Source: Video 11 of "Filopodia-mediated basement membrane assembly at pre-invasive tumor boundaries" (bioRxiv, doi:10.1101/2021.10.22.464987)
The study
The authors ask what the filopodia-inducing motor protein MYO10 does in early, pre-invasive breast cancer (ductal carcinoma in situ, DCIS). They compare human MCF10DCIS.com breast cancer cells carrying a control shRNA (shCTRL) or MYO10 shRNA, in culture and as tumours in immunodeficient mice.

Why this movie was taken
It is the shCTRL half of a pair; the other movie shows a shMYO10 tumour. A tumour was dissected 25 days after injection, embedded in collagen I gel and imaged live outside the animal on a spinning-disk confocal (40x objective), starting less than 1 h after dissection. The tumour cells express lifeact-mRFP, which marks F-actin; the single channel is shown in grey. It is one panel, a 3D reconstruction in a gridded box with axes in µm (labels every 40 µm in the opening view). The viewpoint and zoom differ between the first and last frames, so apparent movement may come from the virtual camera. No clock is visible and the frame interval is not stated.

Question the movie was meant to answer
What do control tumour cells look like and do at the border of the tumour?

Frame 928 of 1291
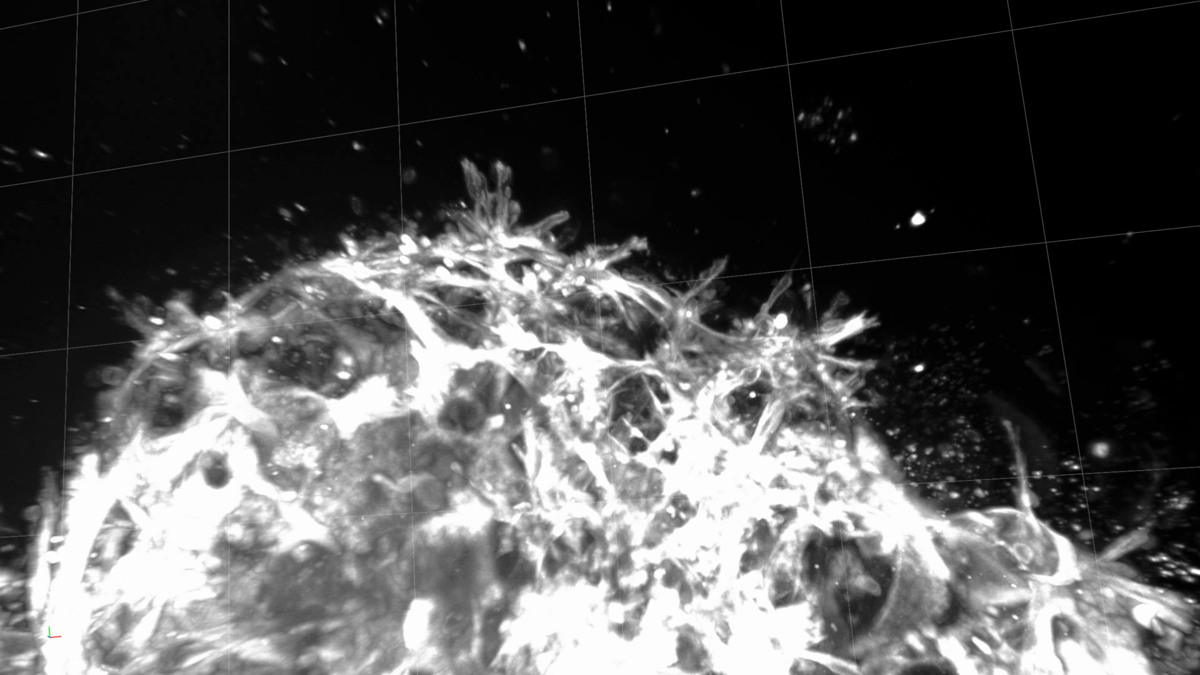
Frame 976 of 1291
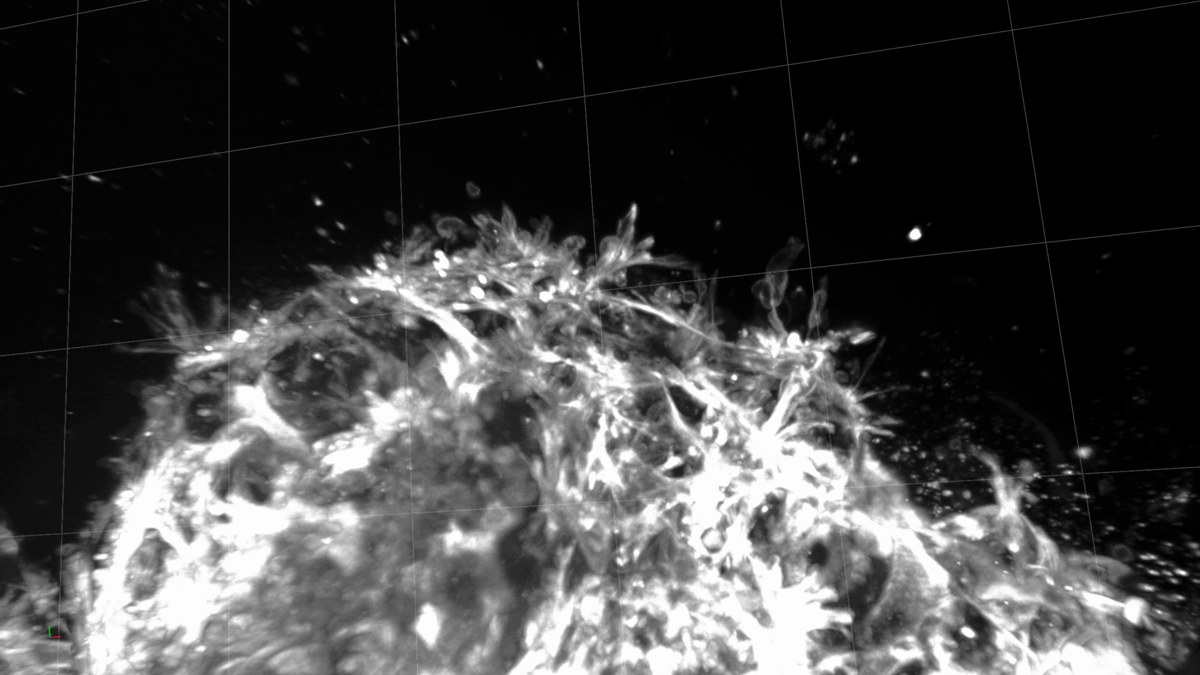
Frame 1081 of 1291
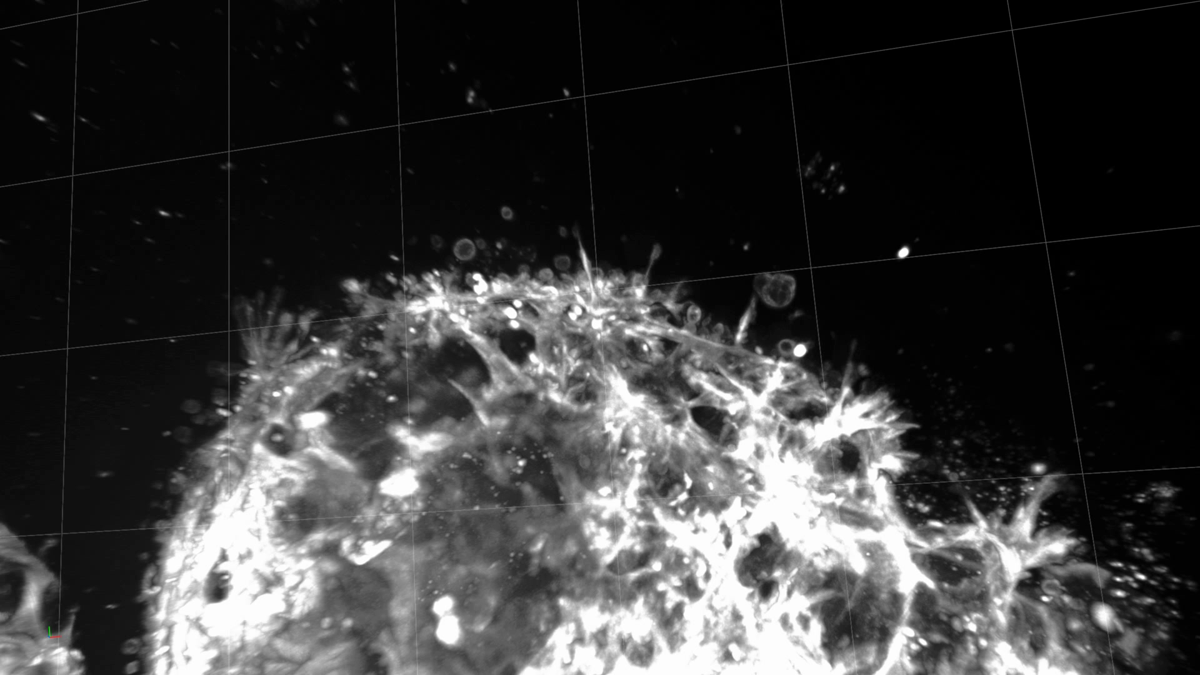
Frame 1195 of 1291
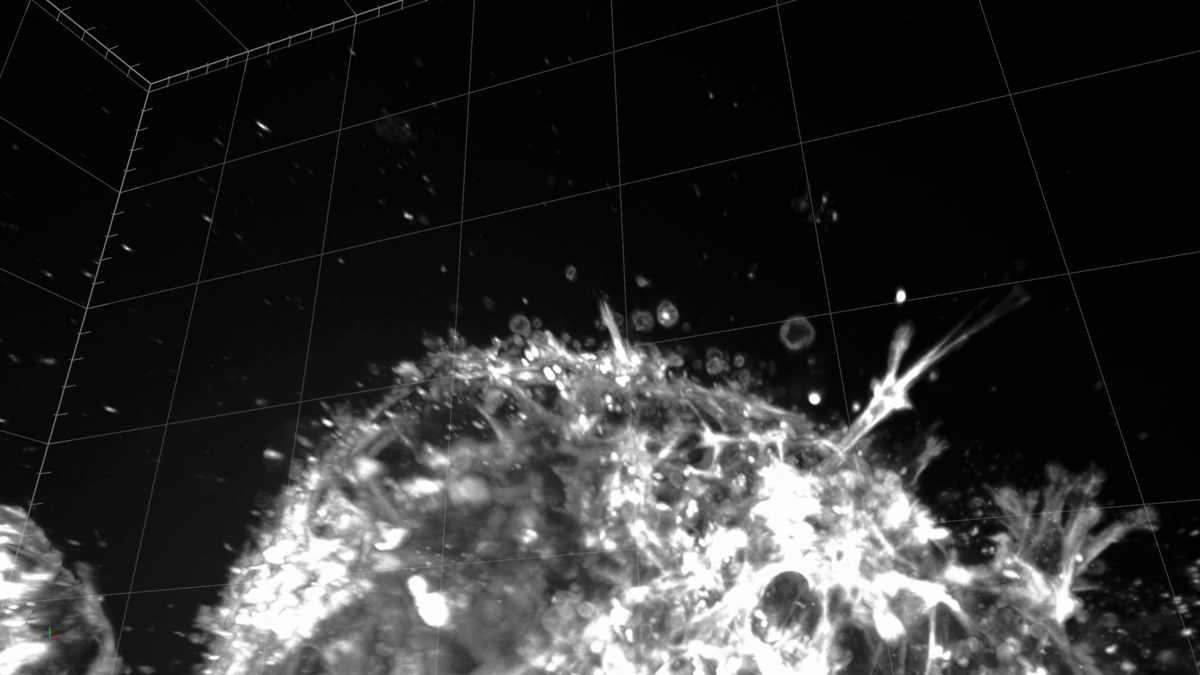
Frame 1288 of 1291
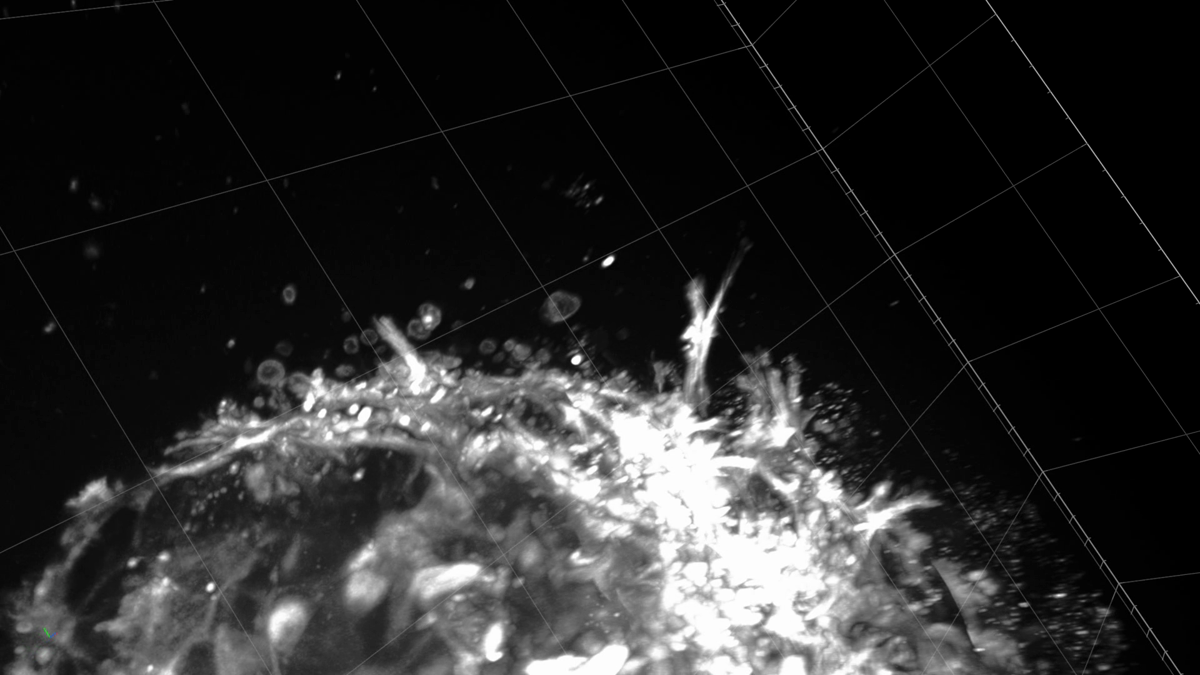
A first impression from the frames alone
Protrusive activity relocates: the crown trades tall spikes for a low fringe with round bodies while shoulder and arm gain spikes. Seen: early recorded states carry tall fans and blades on the crown (885-928). Late states show a low fringe with one or two spikes and many thin-rimmed spheres (1143-1291), while the arm opens into a broad spread of fingers and the shoulder makes the largest process. Simple turnover would leave activity evenly spread, but here one site seems to change from spikes to bleb-like bodies while adjacent sites become more spiky. Established: cells can shift between actin-bundle protrusions and blebs as contractility and adhesion change. Inference: tension, adhesion or matrix contact may be redistributed across the border; local light damage at the crown is a strong alternative.

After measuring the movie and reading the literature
A few tumour spikes round up into bubbles
At the edge of one freshly dissected breast tumour, thin-walled bubbles accumulate over time and two of the eight detected at the end can be followed back to large cell protrusions that swelled and rounded up, while the claimed shift of spikes to neighbouring parts of the border is not statistically supported.

The reader proposed that protrusive activity moves from the crown of a tumour acinus to its shoulder and arm. The tests this needs came out against it. The close-up gives 26 states under a fixed camera. Crown protrusion area per edge length falls from 9.7 to 7.8 px, but only after a mid-series peak and not at all thresholds; the arm nearly doubles; the shoulder gain is one giant process; the left flank, not mentioned, also rises. Against an autocorrelated null the p-values are 0.19 (crown), 0.07 (arm) and 0.45 (shoulder), and crown and arm are not opposed once trends are removed (r 0.12). With so few, long-lived spikes, sectors can drift apart by chance. A weak exchange is not excluded.

The crown does look lower at the end from every final view and spiky from every early view, but the dome also sinks by 79 px, as does much nearby gel debris.

The spheres are the firm part. Ring counts on the dome rise from 0-2 to 8-11, and the rise beats the null at six of six detector settings (p 0.001-0.015); over the whole field p is 0.004-0.029. How strictly they avoid the arm depends on threshold. Of eight rings detected in the last state, two can be followed back to protrusions: a shoulder process that inflated, constricted and left its stalk, and a left-crown process that ballooned at its tip, though a stalk later touches it again. The other six emerge from crowded border or were already free. So conversion of spike to sphere is seen twice, not shown as the rule.

Why it happens is untested. No viability, membrane or contractility marker is present. The authors discarded intravital sequences with high blebbing as apoptotic, which makes decay of the cut tissue a natural suspicion. Against light damage confined to the crown, it does not dim more than the arm. The shMYO10 movie dims strongly yet has no free rings on its main dome, and injected rings would have been found there (34-40 of 40). That is one tumour against one.

The paper plots protrusion number and shows this tumour in Fig. 7E, with round bodies at a spike base on the arm, without comment; it reports neither spheres nor sector changes. The nearest paper opened, a review of vesicle shedding from protrusions, already describes pearling of such structures. What is left as new is two examples on a live tumour explant. A viability dye and membrane marker at low light dose, in several control and shMYO10 explants, would decide between biology and decay.

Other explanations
Redistribution of tension, adhesion or matrix contact (first reader): for, raw crown and arm means move oppositely and arm p is 0.07; against, no detrended or stepwise anticorrelation, left flank also rises, crown trend fails the null and two of six settings. No tension or matrix marker, so untested in mechanism. Likelihood 0.12.
Light damage local to the crown: for, most rings are on the dome; against, same illuminated field and the crown does not dim more than the arm. Depth-dependent dose or oxygen untested. Likelihood 0.2.
Drift, tilt or viewpoint: likely explains the lowered dome, not the rings. Likelihood 0.1 as sole cause of the low fringe.
Spheres are blebs from the cell body, dying-cell fragments or debris: compatible with the 6 of 8 untraced spheres; excluded only for the two traced. Likelihood 0.4 for most spheres.
Residues of retraction, migrasome-like: stalk contact fits; no membrane marker. Likelihood 0.1.

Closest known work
Nearest opened: PMC8448080, review of vesicle shedding by pearling, vesiculation or tip shedding of actin protrusions, including breast cancer cells. Same: beading of protrusions into vesicles. Left as new: seeing it live for two large protrusions on an acinus in a tumour explant in collagen.
PMC7693753 (opened): live actin imaging of filopodial-tip cleavage leaving vesicles. Differs: normal eye cells, flat substrate, no ballooning.
PMC10753850 (opened): commentary on blebs becoming cancer vesicles and large oncosomes. Differs: no spikes as precursors in the passages read.
PMC8394122 (opened): MCF10A acini with actin microspikes in local hot spots; related lineage; no spheres in the passages read.
PMC4484459 (abstract only): large oncosomes of 1-10 µm from blebs, same size range. PMC10585809 (abstract only): filopodial tip vesicles of macrophages.

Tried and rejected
Registration of the dome was contaminated by tissue change; debris tracking replaced it. First segmentation failed on a library argument. Naive Spearman p-values were dropped for an AR(1) null. Two statements of the first draft are withdrawn after a check: that no rings occur on the arm (depends on threshold) and that Video 12 is a weak negative because of haze (injected rings are recovered). Its third conversion event is downgraded to suggestive. Matching Fig. 7E to the arm tip to fix the frame interval did not succeed, so no rates are given. Not run, needs new material: viability dye, membrane marker, lower light dose, ROCK inhibition, labelled collagen, raw 4D stacks. Searches for ex vivo blebbing artefacts found nothing closer.

